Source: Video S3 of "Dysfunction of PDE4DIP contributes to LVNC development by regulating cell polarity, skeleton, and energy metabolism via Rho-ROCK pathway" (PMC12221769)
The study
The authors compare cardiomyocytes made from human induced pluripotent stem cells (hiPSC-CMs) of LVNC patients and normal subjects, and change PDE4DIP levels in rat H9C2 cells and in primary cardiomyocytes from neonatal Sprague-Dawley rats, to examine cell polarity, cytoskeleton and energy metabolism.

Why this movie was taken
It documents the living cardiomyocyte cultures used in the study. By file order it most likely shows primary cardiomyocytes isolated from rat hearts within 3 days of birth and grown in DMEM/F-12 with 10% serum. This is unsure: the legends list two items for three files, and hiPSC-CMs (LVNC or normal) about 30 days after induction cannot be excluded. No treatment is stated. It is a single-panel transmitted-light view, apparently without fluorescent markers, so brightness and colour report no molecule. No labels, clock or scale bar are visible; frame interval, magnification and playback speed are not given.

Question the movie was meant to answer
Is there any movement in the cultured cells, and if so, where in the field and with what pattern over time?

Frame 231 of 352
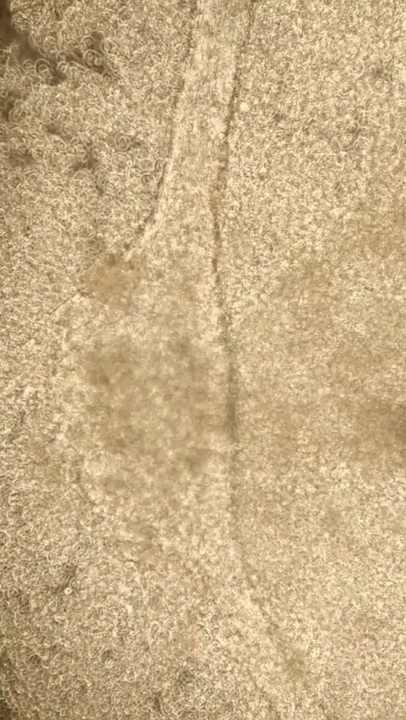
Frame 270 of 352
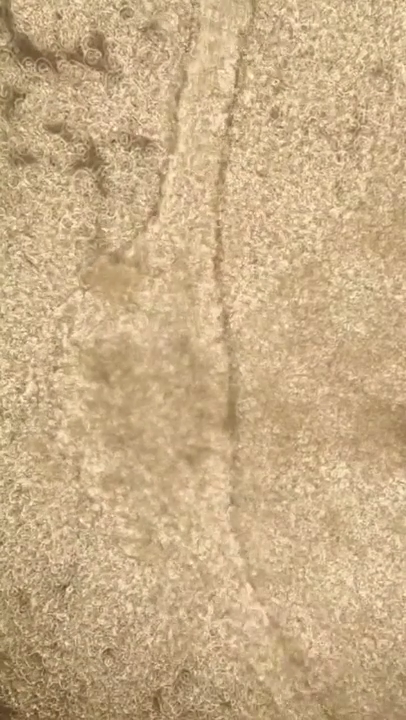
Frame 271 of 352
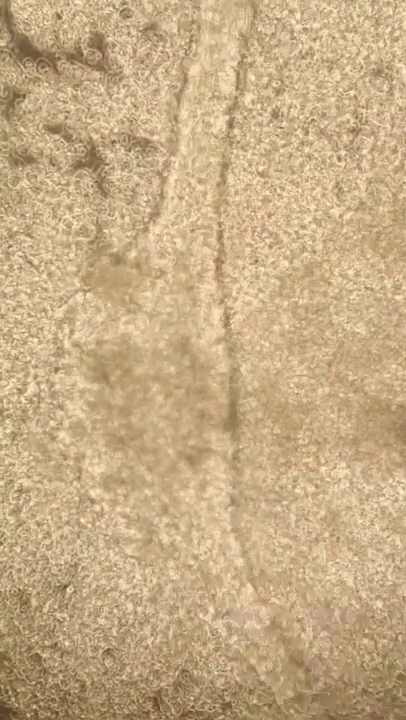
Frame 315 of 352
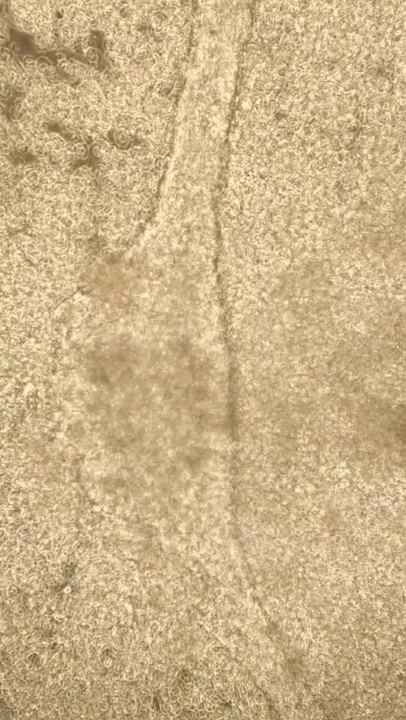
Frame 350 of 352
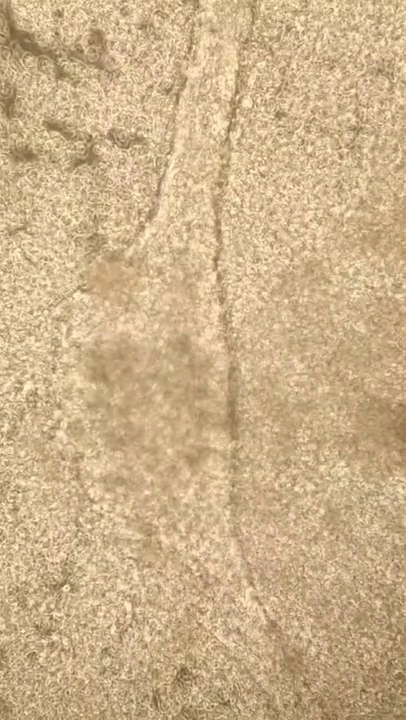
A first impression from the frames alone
The early beat takes a different path, sliding lengthwise along the cord. The beats from 56, 243 and 318 nearly repeat one sideways path. The early beat first slides lengthwise away from the patch and then toward it by nearly a quarter of the cord's width. A changed motion path together with changed timing suggests that the impulse entered from another side, or that some cells had not recovered and did not join in. Incomplete recovery is a real alternative to a new origin, because only this beat began right after relaxation. The path then returns to its usual form at 318.

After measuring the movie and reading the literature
An early heartbeat tugs the tissue strand lengthwise
In a dish of beating heart cells, the one beat that came too soon after the last pulled a tissue strand along its length, stretching its lower part before shortening it, while three other beats in the same film followed nearly the same sideways path.

What separates the causes, voltage or calcium mapping with early pacing, cannot be done on this film. The check that could be done, the order in which rows of the strand first move, showed no reversed wave. The cause is therefore untested; the movement itself is solid.

The strand beats in two strokes. In the beats at 56, 243 and 318 the upper cord jerks left, then swings right, and the three aligned paths agree to 0.6-1.4 px. The single early beat, at 263-264 and only 21 frames after the previous start, differs by 3.8-5.5 px while the far sheet moves less than about 1 px.

The first reader's observation holds. The dense spot goes 2.7 px away from the patch, then 7.4 px toward it; in 3 of 3 regular beats it goes 1.0-1.3 px toward, then 3.7-4.4 px away. Two refinements: sideways strokes survive at reduced size, and the patch slides along with the cord. A kymograph shows the slide by eye.

Camera movement is unlikely. The lower edge darkens at 268-272, but the slide has begun by then, and a much larger darkening left beat 56 on its usual path.

Strain is the most informative measurement. The lower strand shortens from the first frame in 3 of 3 regular beats. In the early beat it first lengthens by 0.5%, turns to clear shortening at +6 to +7 and reaches about -2.1%, against -0.8 to -0.9%. Changing the reference frames or using either half of the strand does not alter this. Unfinished relaxation therefore does not explain it.

I read this as a changed sequence of regional contraction, at about 60%. An impulse entering elsewhere and the usual impulse delayed in partly recovered tissue fit equally well. Two results weigh against it: movement starts nearly together along the strand, and transverse shortening of the patch is only about two frames late. Regional weakness, with neighbours stretching and then compressing the strand, remains at about 28%. Movement is also an imperfect guide to activation (PMC9299844).

The other two movies have no closely coupled beat and cannot test it. The passages and supplement text read use the videos only to show that cells beat, and the four figures opened have no motion trace. The nearest known result is that pacing an hiPSC-CM sheet from different sites changes local motion direction (PMC7511828). What is left is one clean spontaneous example, in one strand of uncertain cell type, with a stretch-then-deeper-shortening sequence.

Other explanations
1. Regional weakness or mechanical imbalance without changed activation order, about 28%. For: upper-cord sideways motion falls to about 60% of normal, and movement starts nearly together along the strand; a weak region can be stretched and later compressed by its neighbours. Against: the lower strand shortens more, not less, than usual, though passive compression is not excluded.
2. Incompletely recovered tissue slowing the usual impulse: included in the best explanation (about 30%) and not separable from a new entry site. For: only this beat starts 21 frames after the previous onset.
3. Unfinished relaxation or altered starting position, about 6%. For: at 261-263 the cord sits about 2 px and the spot about 1 px to the right. Against: about 1 px of cord offset persists at rest at 290-300; lower-strand strain is flat just before onset and the result is unchanged with references 235-240 or 296-300.
4. Camera movement, shading/parallax or a nudge of the dish, about 6%. For: the lower edge darkens at 268-272, so the view was disturbed during this beat. Against: the slide starts at 264; the sheet stays still; far stronger darkening at 56-72 left beat 56 on the regular path; shading at 178 moved almost nothing; shading persists after the strand returns. A fluid nudge of a raised strand cannot be fully excluded.

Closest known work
Nearest: PMC7511828 (passages and part of Results read). hiPSC-CM sheets with motion vectors plus field potentials; contraction starts around the paced site and local vector directions differ with pacing site. Same: motion direction can change with entry site. Different: imposed pacing at fixed rates. Left as new: one spontaneous, closely coupled beat bracketed by regular beats, with lengthwise stretch before a deeper, later shortening.
PMC9299844 (passages read): multiphasic contraction on rigid plastic although local action potentials were identical; fits the two-stroke beats and warns against reading motion as activation.
PMC6895104 (passages read): maps contraction origins and propagation in beating culture; no early-beat comparison in those passages.
PMC5032133 (opened whole): premature beats in patients change regional timing and motion on MRI.
PMC9541716 (not opened, search opening only): active force contributes to beating variability.

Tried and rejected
A check (template matching) returned nothing and was replaced by FFT tracking. One reference for the whole movie was dropped for beat measurements because focus and view shift near 170-180 and 207. Camera shift, shading and noise were tested; the frame-220 quiet window has about 0.6 px slow dy drift. Reference frames and strand halves were varied without changing the strain result. A reversed order of first movement was looked for and not found. Upper-cord strain in the early beat depended on the reference frame (peak +3.8, +3.0 and +3.0%, at different times, with different early values), so no claim rests on it. No file header was found, so no real time is assigned. Five of six literature searches, on motion direction and early beats, found no single spontaneous early beat reversing strain in culture; the sixth, on LVNC iPSC cells, gave nothing on this.

